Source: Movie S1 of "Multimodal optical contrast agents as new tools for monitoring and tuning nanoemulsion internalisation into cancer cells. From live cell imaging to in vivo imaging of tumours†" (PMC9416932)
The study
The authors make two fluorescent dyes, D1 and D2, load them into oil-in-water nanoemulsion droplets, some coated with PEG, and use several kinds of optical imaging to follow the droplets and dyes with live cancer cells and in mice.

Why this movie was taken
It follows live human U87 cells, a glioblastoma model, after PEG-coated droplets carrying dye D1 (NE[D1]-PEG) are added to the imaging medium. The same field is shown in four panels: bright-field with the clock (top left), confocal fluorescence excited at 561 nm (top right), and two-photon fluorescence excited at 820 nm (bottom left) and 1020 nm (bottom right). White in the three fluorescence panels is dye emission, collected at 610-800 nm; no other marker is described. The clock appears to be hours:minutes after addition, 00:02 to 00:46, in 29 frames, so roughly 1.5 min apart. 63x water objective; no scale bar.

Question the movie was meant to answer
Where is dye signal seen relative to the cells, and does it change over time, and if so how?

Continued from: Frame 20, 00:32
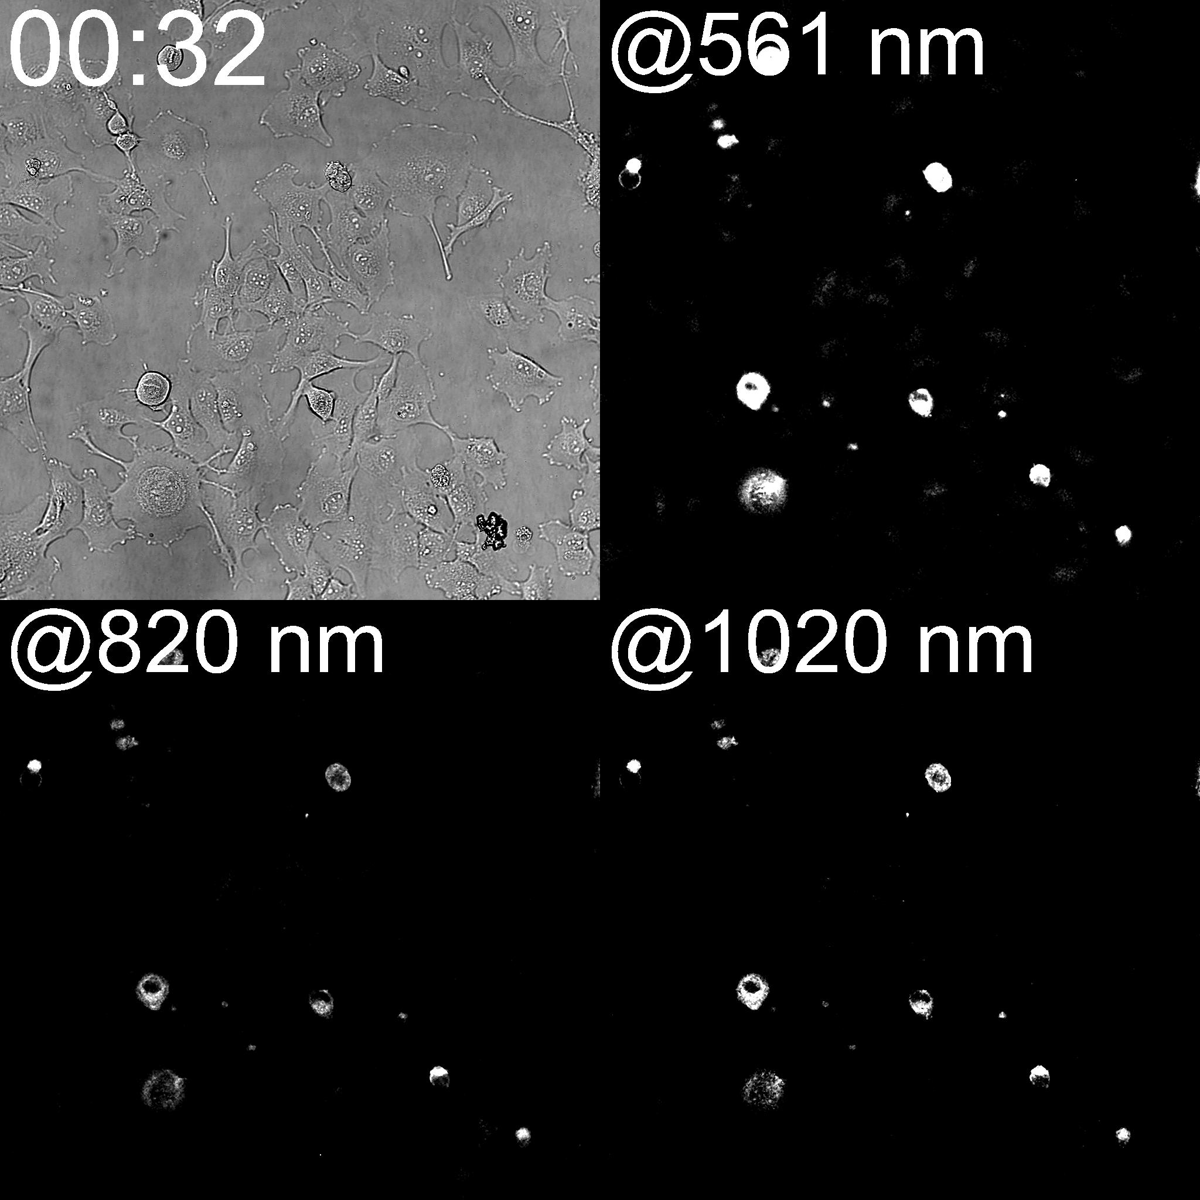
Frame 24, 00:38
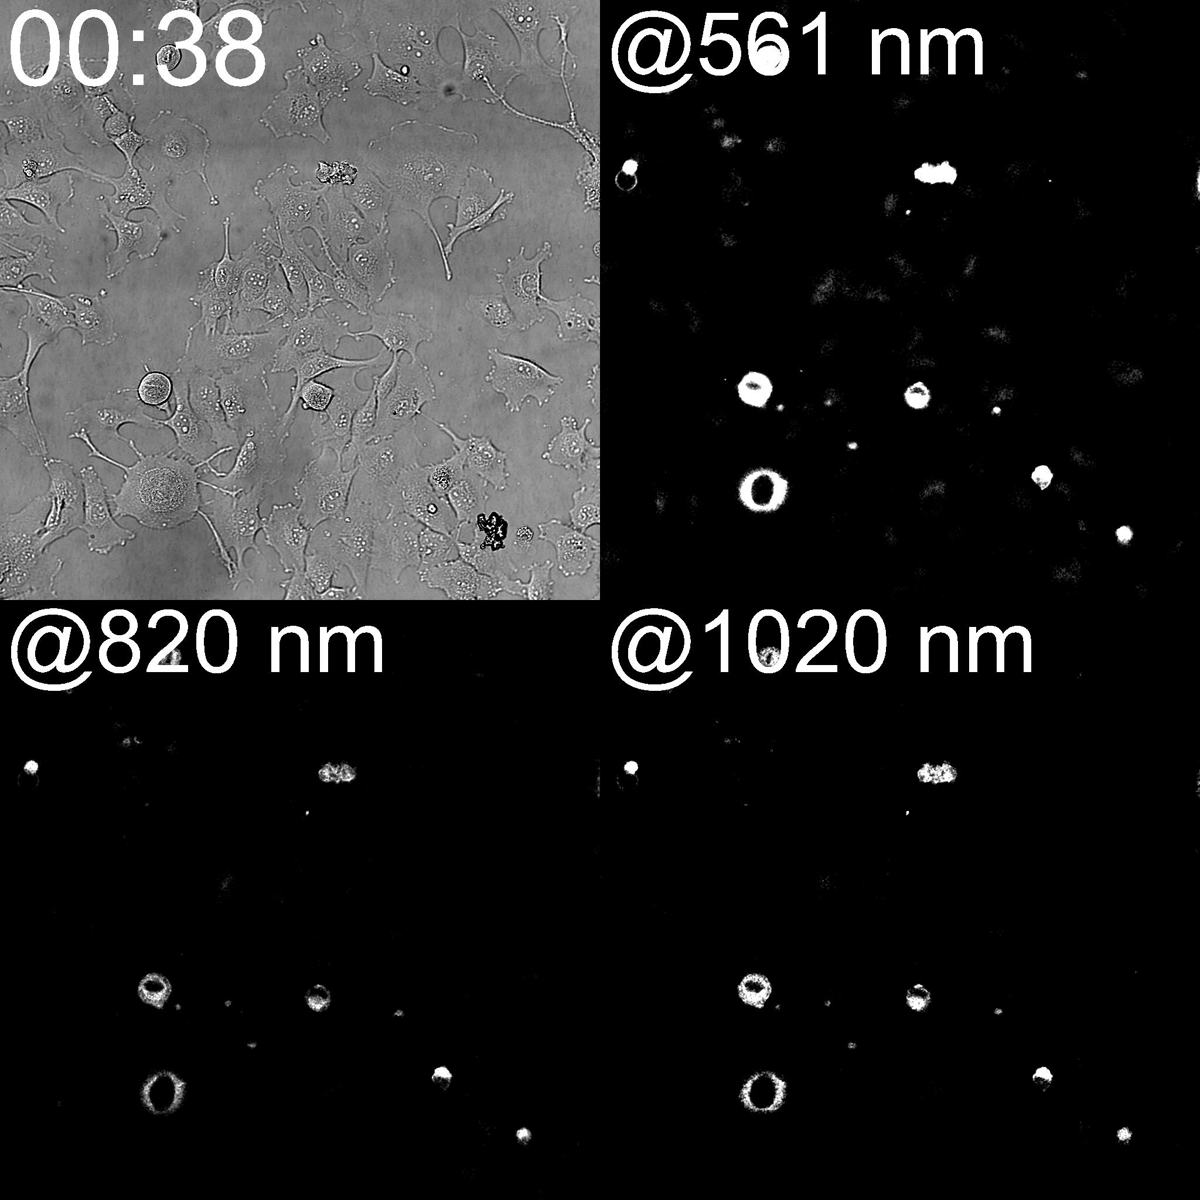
The round cell at the upper centre divides: it elongates, gains a waist by 00:35, and is two knobbly lobes by 00:38. This favours the anaphase reading over apoptosis. Blebs cover its whole surface, including the waist, rather than only the poles where dividing cells often bleb, so its cortex is probably unusually weak or under high pressure as it cleaves. Both lobes carry dye in all three channels.

In the very large cell, a dye-free oval reappears inside a bright ring, first in the two-photon channels at about 00:35 and then at 561 nm by 00:37. This supports the view that its nucleus never filled with dye. The cell's broad lamella also draws in, so it is probably thickening until the section crosses the nucleus, though focus may have shifted.

The neighbouring sphere's dark centre narrows toward a bar, perhaps chromosomes aligning at metaphase. A compact cell to its right rounds up, while the earlier daughters keep flattening and dim sharply toward the level of spread neighbours.

Haze in spread cells strengthens by roughly a third at 561 nm, while cell-free areas stay dark. This is consistent with slow cytoplasmic uptake, but a focus shift could contribute.

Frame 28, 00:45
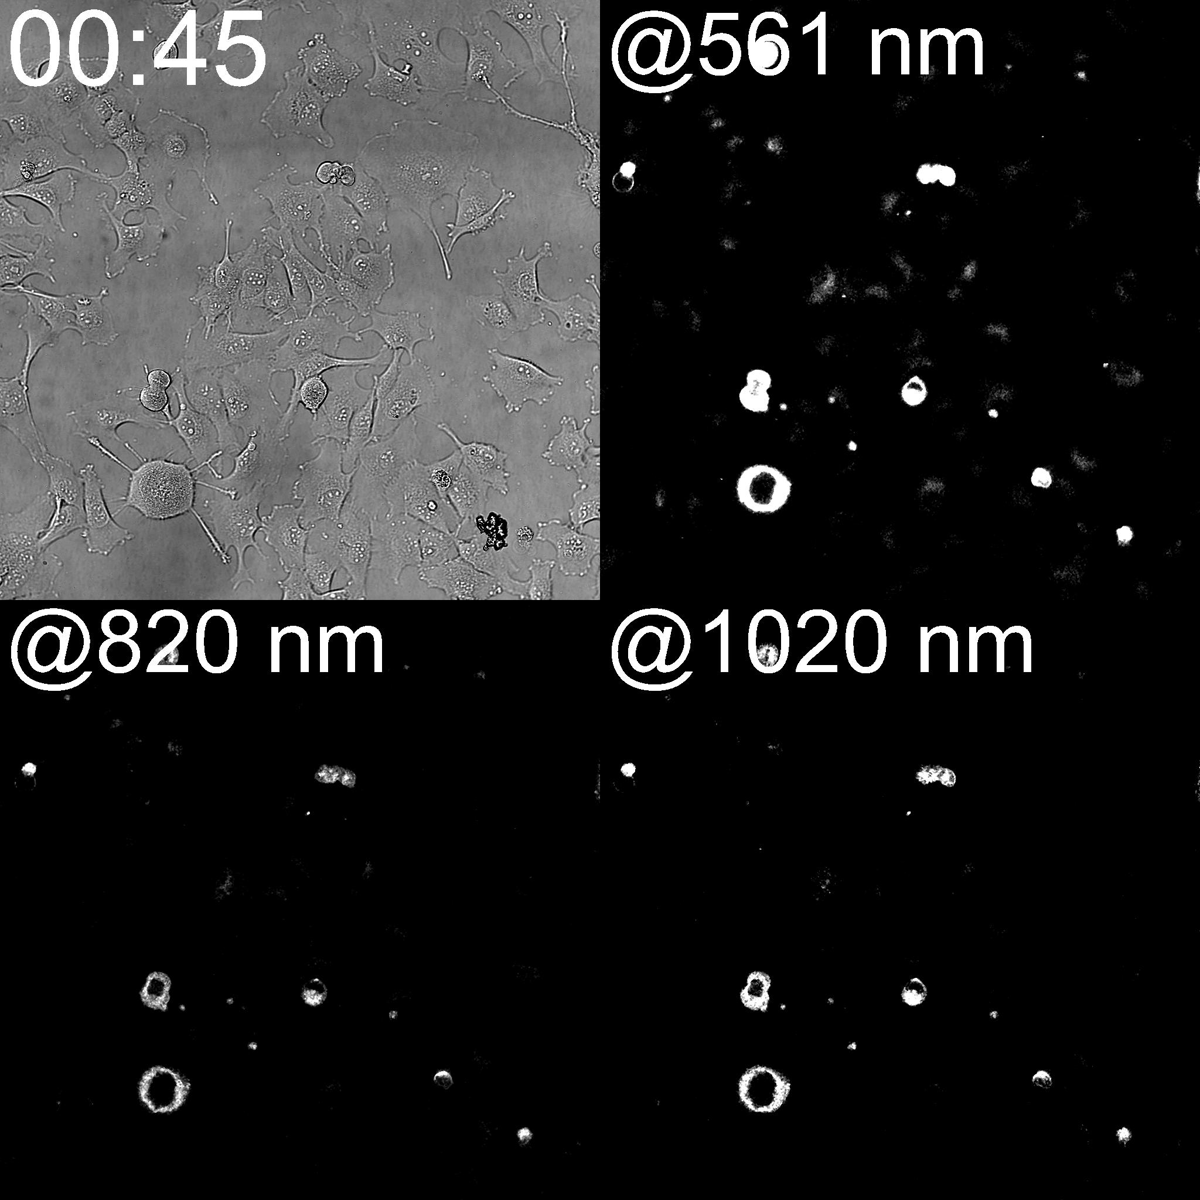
The sphere above the very large cell divides, confirming that its dark bar was probably a metaphase plate. The bar is still there at 00:40; by 00:42 the dark zone widens into a block in a barely elongated cell, probably anaphase starting. The cell pinches at 00:43 and forms two lobes by 00:45, stacked across the bar's long axis as expected when the spindle pulls chromosomes away from the plate. Both lobes inherit dye. The upper-centre daughters lose their knobbly surface and become smooth, rounded lobes, so blebbing has largely subsided as division finishes.

The very large cell rounds up steadily through this interval: its remaining lamella draws in, its body narrows by about a quarter, and stiff processes that are probably retraction fibres stay behind. Its two-photon ring about doubles in signal around a still-dark centre, as expected if retraction piles labelled cytoplasm into a thicker cell. This suggests mitotic entry, perhaps of a polyploid cell, though detachment remains possible. The compact cell to the right of the dividing pair also becomes smoother and rounder.

Spread cells brighten faster than before: their cytoplasmic patches nearly double at 561 nm in seven minutes, in almost every cell, and a few become faintly visible with two-photon excitation, while cell-free areas stay dark. They remain far dimmer than rounded cells. The trend supports uptake, but the route and droplet integrity remain unknown.

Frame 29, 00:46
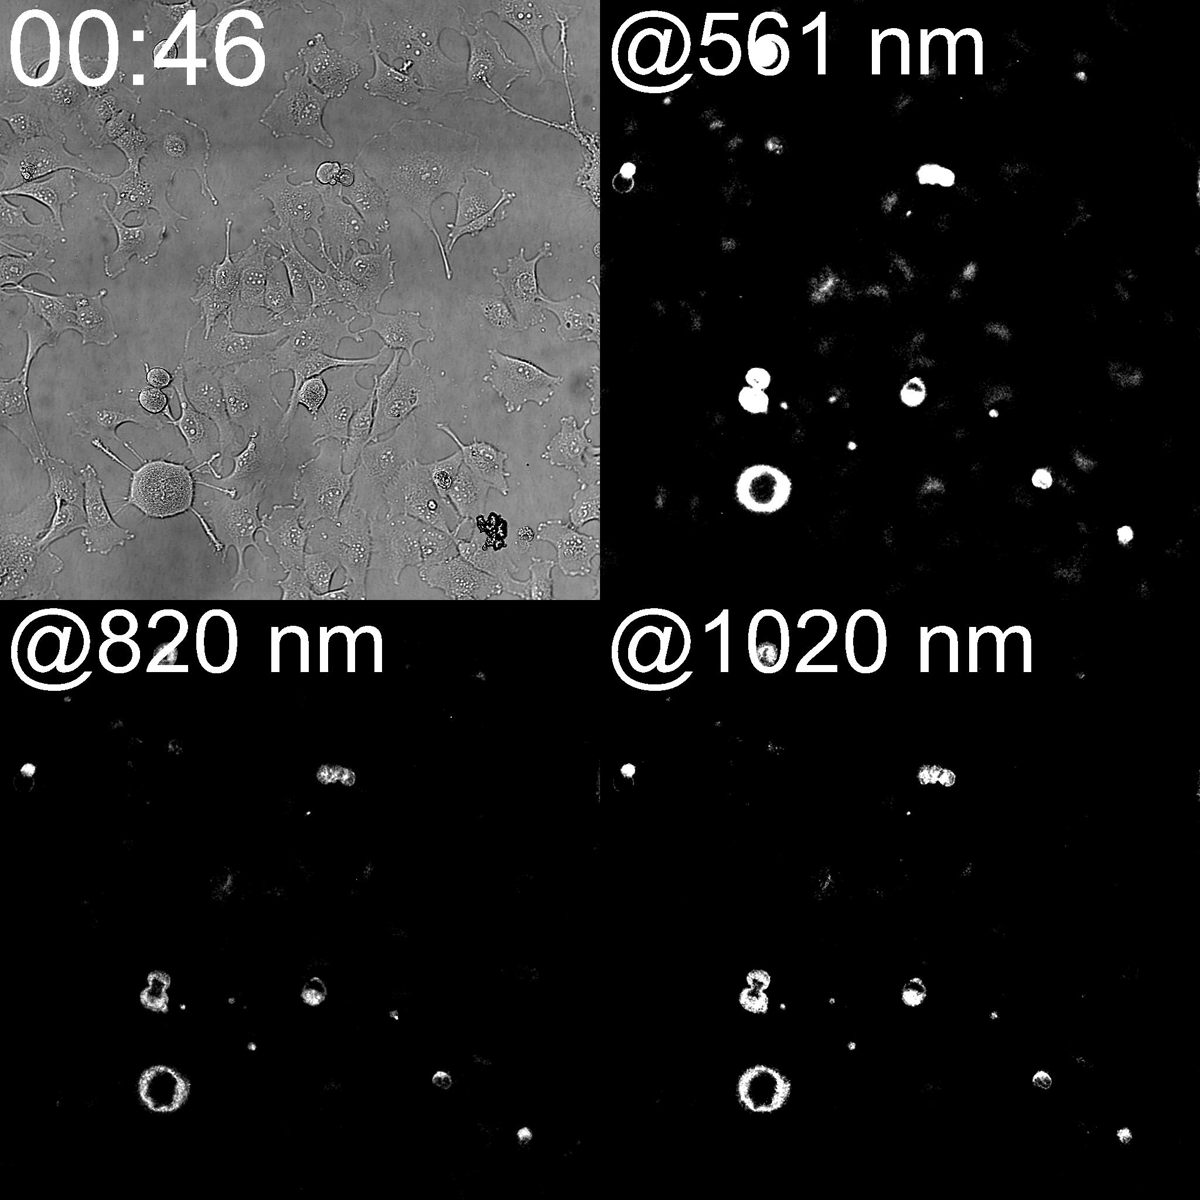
The cell above the very large cell pushes cleavage onward within about a minute: its waist narrows sharply and the daughters become two distinct rounded lobes, as expected when an actomyosin ring tightens. Both two-photon channels show an hourglass of dye around a dark interior that extends into both lobes. In other human cells the spindle sits in a zone largely free of membranes, with endomembranes packed outside it [PMC9066052], so dye-bearing membranes are probably being kept away from the separating chromosomes and the spindle between them. The 561 nm signal fills the lobes more fully, so dye absence there is harder to judge.

The very large cell is still rounding: its last drawn-out corner pulls in and its edge sharpens, on retraction fibres, with its dye ring and dark centre otherwise unchanged. Mitotic entry remains unproven.

Spread cells keep gaining dye, with most cytoplasmic patches brighter at 561 nm than a minute earlier. Over the whole movie, D1 signal stays mainly cytoplasmic and brightest in rounded cells, while spread cells gain a faint haze that strengthens fastest in the last eight minutes. That is consistent with continuing uptake, but cannot separate droplet endocytosis from dye transfer.

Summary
Live U87 cells take up dye D1 from PEG-coated oil droplets while continuing to move and divide. D1 is probably held in cytoplasmic membranes or lipid, either carried in within endocytosed droplets or transferred from the oil. At 00:02, compact and rounded cells already emit strongly, while most spread cells are nearly dark. The bright cells keep gaining dye from the first minutes. Spread cells gain faint cytoplasmic patches at 561 nm, clear from about 00:26 and nearly doubling from 00:38 to 00:45, and a few become just visible with two-photon excitation.

Three labelled cells divide: the cell on the thin process (00:22-00:24), the upper-centre cell (00:35-00:38), already showing a probable metaphase plate at 00:02, and the cell above the very large cell (00:43-00:46). Each passes dye to both daughters. The first pair dims as it flattens by 00:38, so cell height within the optical section probably sets much of the apparent brightness. The very large cell rounds up from about 00:38 to 00:46, keeping a dye ring around a dark centre. Labelled cells can therefore complete division over this period, although longer-term toxicity is untested.

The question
The movie answers this partly. Dye signal lies mainly in the cytoplasm, around dark nuclear or chromosome regions, as the two-photon rings show at 00:02, 00:13 and 00:38. Temporary filling of the very large cell's centre (about 00:10-00:35 at 561 nm, and from 00:16 with two-photon excitation) is better explained by the section catching cytoplasm above or below the nucleus. Signal rises in both groups. The upper-centre sphere gains about half again at 820 nm from 00:03 to 00:18 at constant size, which changing height explains poorly. Spread cells brighten later (compare 00:02, 00:26 and 00:46) while cell-free areas stay dark. Uptake fits both, although focus drift could contribute and the display hides the weakest signal. Field-wide dips at 00:19 (820 nm) and 00:29 (1020 nm) last one frame and are not dye loss. The movie does not show the uptake route, the organelle, or whether droplets remain intact.

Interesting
1. Rounded cells look much brighter than spread neighbours, and the first daughters dim while flattening. Cell height in the section probably explains much of this (moderately sure), but not the steady gain in the upper-centre cell during probable metaphase. Clathrin-mediated endocytosis is shut down in early mitosis in other human cells [PMC3924242], so dye transfer or another route may load it (low confidence). Z-stacks with total D1 per cell, beside a volume dye, and uptake in mitotic cells with endocytosis blocked would separate these.

2. D1 avoids the central bar before division and the hourglass-shaped interior at 00:46. Dye-bearing membranes are probably kept out of the chromosomes and spindle (fairly sure of exclusion, less of the structures), matching the membrane-free spindle zone described in other human cells [PMC9066052]. Labelling DNA, tubulin, ER and lipid droplets would show what D1 follows.

3. The very large cell rounds over about eight minutes to the end of the movie, on probable retraction fibres. It could be a polyploid cell entering mitosis, or a cell losing adhesion (low confidence). Longer imaging with a DNA label and a viability marker would decide; untreated controls would test whether droplets matter.

